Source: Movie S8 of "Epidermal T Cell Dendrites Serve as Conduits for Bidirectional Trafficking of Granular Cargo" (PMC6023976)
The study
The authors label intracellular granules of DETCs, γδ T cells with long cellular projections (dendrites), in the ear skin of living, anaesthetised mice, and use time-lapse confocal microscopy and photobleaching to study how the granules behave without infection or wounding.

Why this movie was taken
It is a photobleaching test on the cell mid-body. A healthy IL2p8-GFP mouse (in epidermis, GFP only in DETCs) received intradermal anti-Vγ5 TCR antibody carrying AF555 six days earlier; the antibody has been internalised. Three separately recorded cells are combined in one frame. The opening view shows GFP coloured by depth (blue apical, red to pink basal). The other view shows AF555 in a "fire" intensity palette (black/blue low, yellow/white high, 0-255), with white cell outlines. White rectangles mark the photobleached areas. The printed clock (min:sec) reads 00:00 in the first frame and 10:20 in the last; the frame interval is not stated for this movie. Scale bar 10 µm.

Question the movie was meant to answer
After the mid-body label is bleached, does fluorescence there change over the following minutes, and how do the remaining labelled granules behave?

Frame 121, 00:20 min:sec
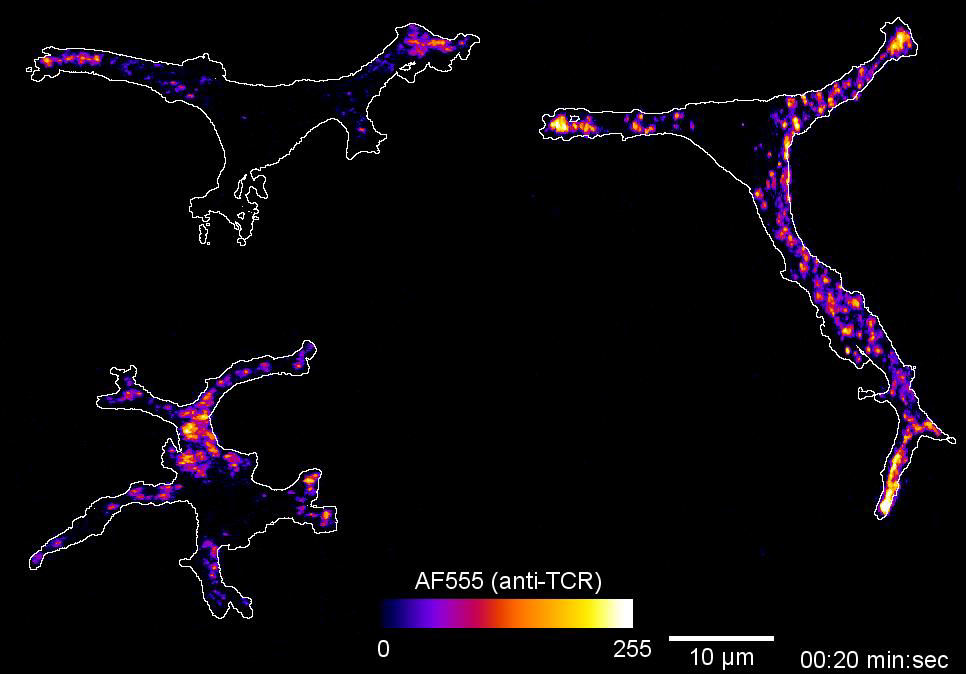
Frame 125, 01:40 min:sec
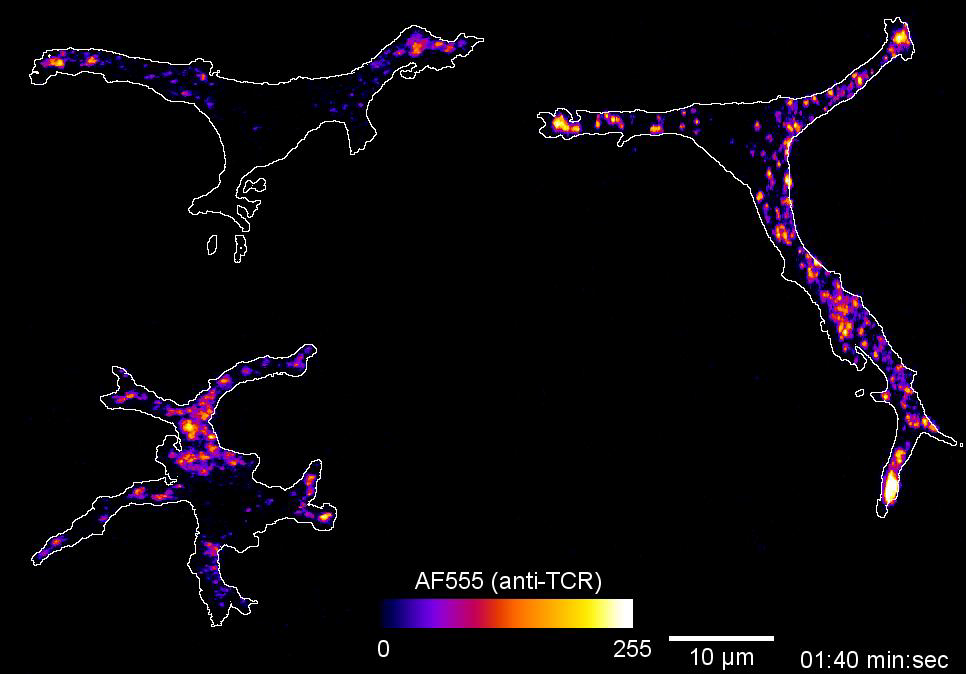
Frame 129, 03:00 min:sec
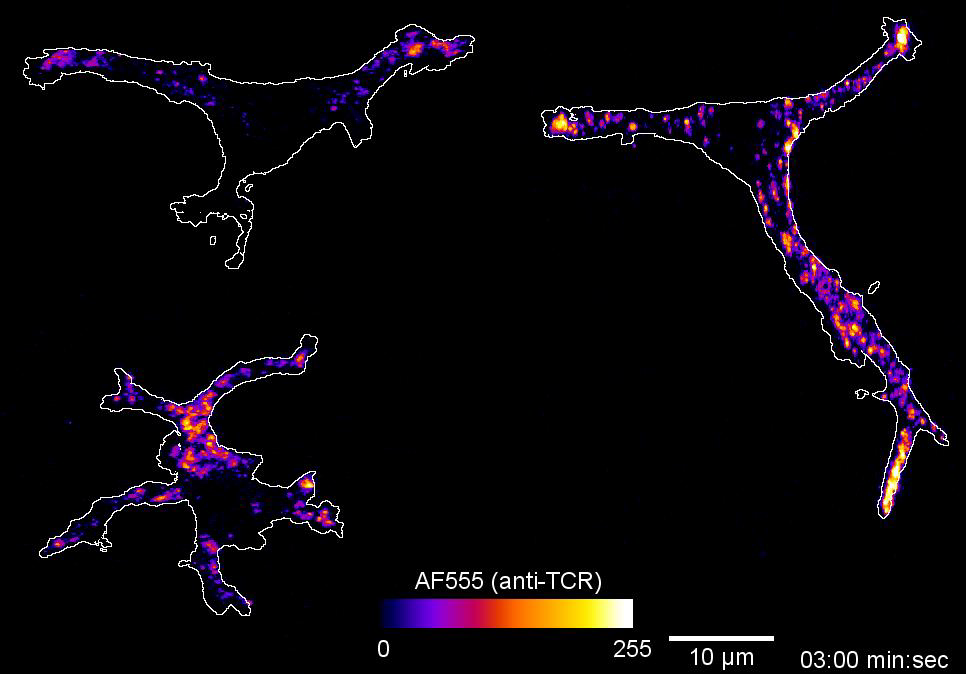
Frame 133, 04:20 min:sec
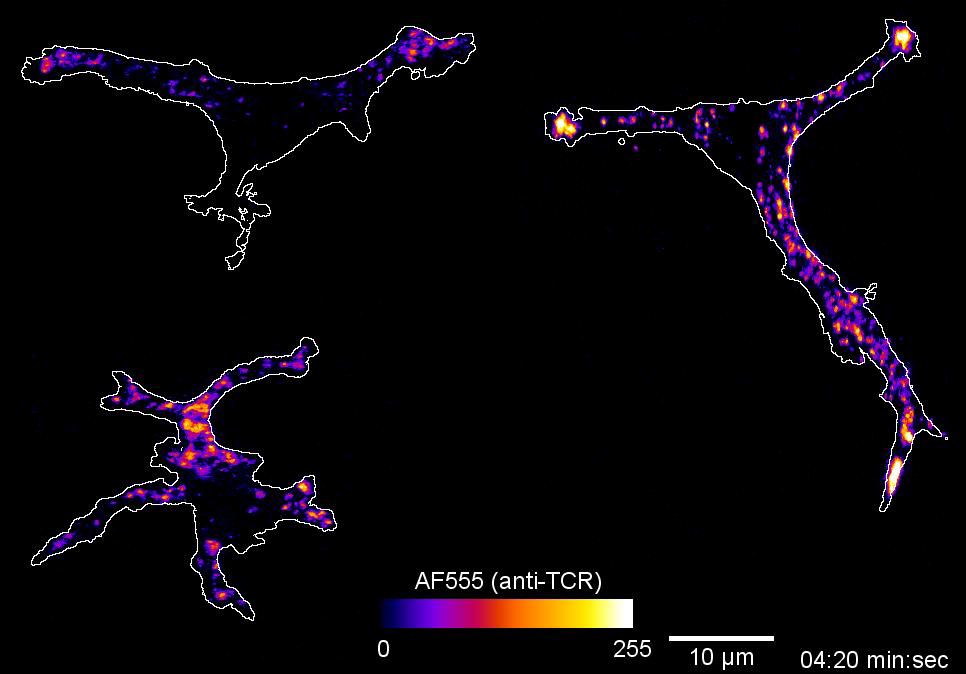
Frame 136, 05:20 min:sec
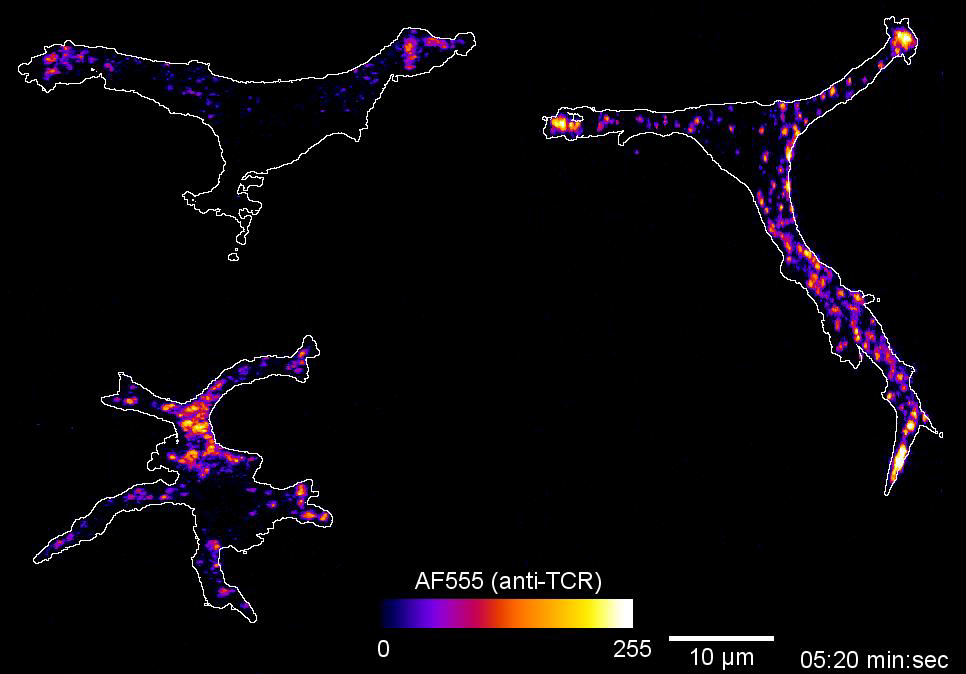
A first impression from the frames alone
The bleached body divides into an upper zone that granules enter and a lower zone they do not. Seen: before bleaching, granules filled the body. Afterwards, spots scatter across the upper body from about 05:00. The lower body, only a few micrometres further on and bordered by labelled granules at the dendrite junction, is still almost empty at 10:20; one spot at 04:40 was gone 20 s later. Established: motor-driven endosomes could cross this distance in seconds. Inference: the body may contain a through-route linking the dendrites and a separate, slowly exchanging store around or below the nucleus. The slow mid-body recovery would then reflect two granule pools rather than one slow pool. The original granules may still be present there but bleached, so emptiness means lack of exchange, not lack of granules.

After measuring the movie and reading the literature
Bleached T cell body refills unevenly
In one of three skin T cells whose middle was bleached, glowing granules returned within ten minutes along the side joining its dendrites and along the junction edge but hardly entered the lower-left corner, on the evidence of only about seven granules; a second cell was borderline and the third showed nothing of the kind.

Epidermal T cells carry swallowed TCR antibody in granules. The movie bleaches the middle of three cells and watches labelled granules return. The first reader saw one body divide into an upper zone that refills and a lower zone that does not. The tests of mechanism, a nuclear label, z-stacks and photoconverted granules, cannot be run on this projection.

The unevenness is clear in 1 of 3 cells, but its shape differs. Before bleaching, the lower-left body was nearly as full as the upper-left (11 versus 15 spots). At 440-620 s the upper-left holds 6.3 spots per frame and the lower-left 0.7, at any threshold tried in the same order. At 2-4 µm from unbleached cytoplasm the upper part has recovered 7-9% and the lower about 1%; within 1 µm the order reverses, 10% against 45%, because the lower right, beside the labelled junction, refills well. The empty part is a lower-left pocket, and dim granules visit it briefly.

Is it more than distance and luck? Random walkers started from the real granules put 2.6-3.1 spots in the lower-left where 0.7 were seen, though they also underfill the upper-left. Letting each simulation choose its own emptiest half, the observed 4.6% has P of 0.05-0.11 for slow motion and 0 of 250 for faster motion. In the same test cell 1 is borderline at best (P 0.05-0.26 at the two faster settings) and cell 3 is ordinary. The result rests on about seven granules, with no correction for picking one cell.

A through-route beside a separate perinuclear store remains untested: bleached granules are invisible, and a GFP-dark spot at the pocket's border might be a nucleolus or a vacuole. One cell in S7 gives partial support: a body region leading to no dendrite stays dark for 30 minutes, though the recording fades and distance is uncontrolled. Against a closed store, Figure 5B shows one bleached mid-body carrying granules again by 113 minutes (by eye).

The source reports slow mid-body recovery as one curve and names the unconnected area in S7. A slow perinuclear cloud beside mobile peripheral endosomes is known in cultured cells (PMC4930482). What is left as new is one unevenly refilled body. The likeliest reading is ordinary: sparse traffic between dendrites leaves a dead-end corner unvisited for ten minutes. Chance is the main rival.

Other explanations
1) Chance: about seven persistent granules with clustered entry, and one cell picked of three; about 30%. For: P 0.05-0.15 at the slow-motion end, uncorrected for cell choice; cell 3 ordinary. Against: 0 of 250 at D 0.8 and 1.5. 2) A distinct, slowly exchanging pool around or below the nucleus (first reader); about 10%. For: the pocket was full before bleaching; S7. Against: bleached granules are invisible so retention is unseen; Figure 5B refills by 113 min; no nuclear marker or z. 3) Display or depth artefact; about 5%. For: Methods threshold background and stretch contrast, and the pocket is 95% exact zeros late. Against: it was bright before bleaching and the ordering holds at every spot threshold; both halves start near zero at 20 s. 4) Plain distance from the source: does not by itself fit cell 2; sufficient for cell 3, and for cell 1 at D 0.8 (borderline at D 1.5).

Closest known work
Nearest opened: PMC6023976 (source): same cells, slow mid-body recovery, and an unconnected body area in S7. Left as new: only that one bleached body refilled unequally inside itself. PMC4930482 (opened, passages): a relatively immobile perinuclear vesicle cloud and a mobile peripheral contingent, organised by RNF26; same two-mobility principle, but in cultured MelJuSo/HeLa cells and by tracking, not T cells, skin or local bleaching. Not opened, search openings only: PMC8316374 (SNX19 tethers endolysosomes to ER, lowers motility), PMC10505911 (perinuclear vimentin/RNF26 retention), PMC12864862 (perinuclear lysosomes less mobile).

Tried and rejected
Palette inversion failed first because of a wrong colour-bar range, corrected in checks. Outline mask lost cell 3, replaced by the GFP mask. Simple upper/lower split is confounded by the right strip. Continuous diffusion model: cell 2 lower-left 0.52 seen vs 4.1-5.0, but upper-left also below model (4.86 vs 6.8-7.3) and right strip above (15.0 vs 7.4); cell 1 far lower 0.23 vs 0.35-0.66; cell 3 far lower 2.39 vs 1.3-1.8, no deficit. The two models disagree on whether the upper-left is over- or under-filled. First particle simulation crashed, redone. View of S6 failed as it was not opened. Limits: static GFP mask, 2-D projection, fading uncorrected, walkers not motor driven, P values not corrected for cell choice.

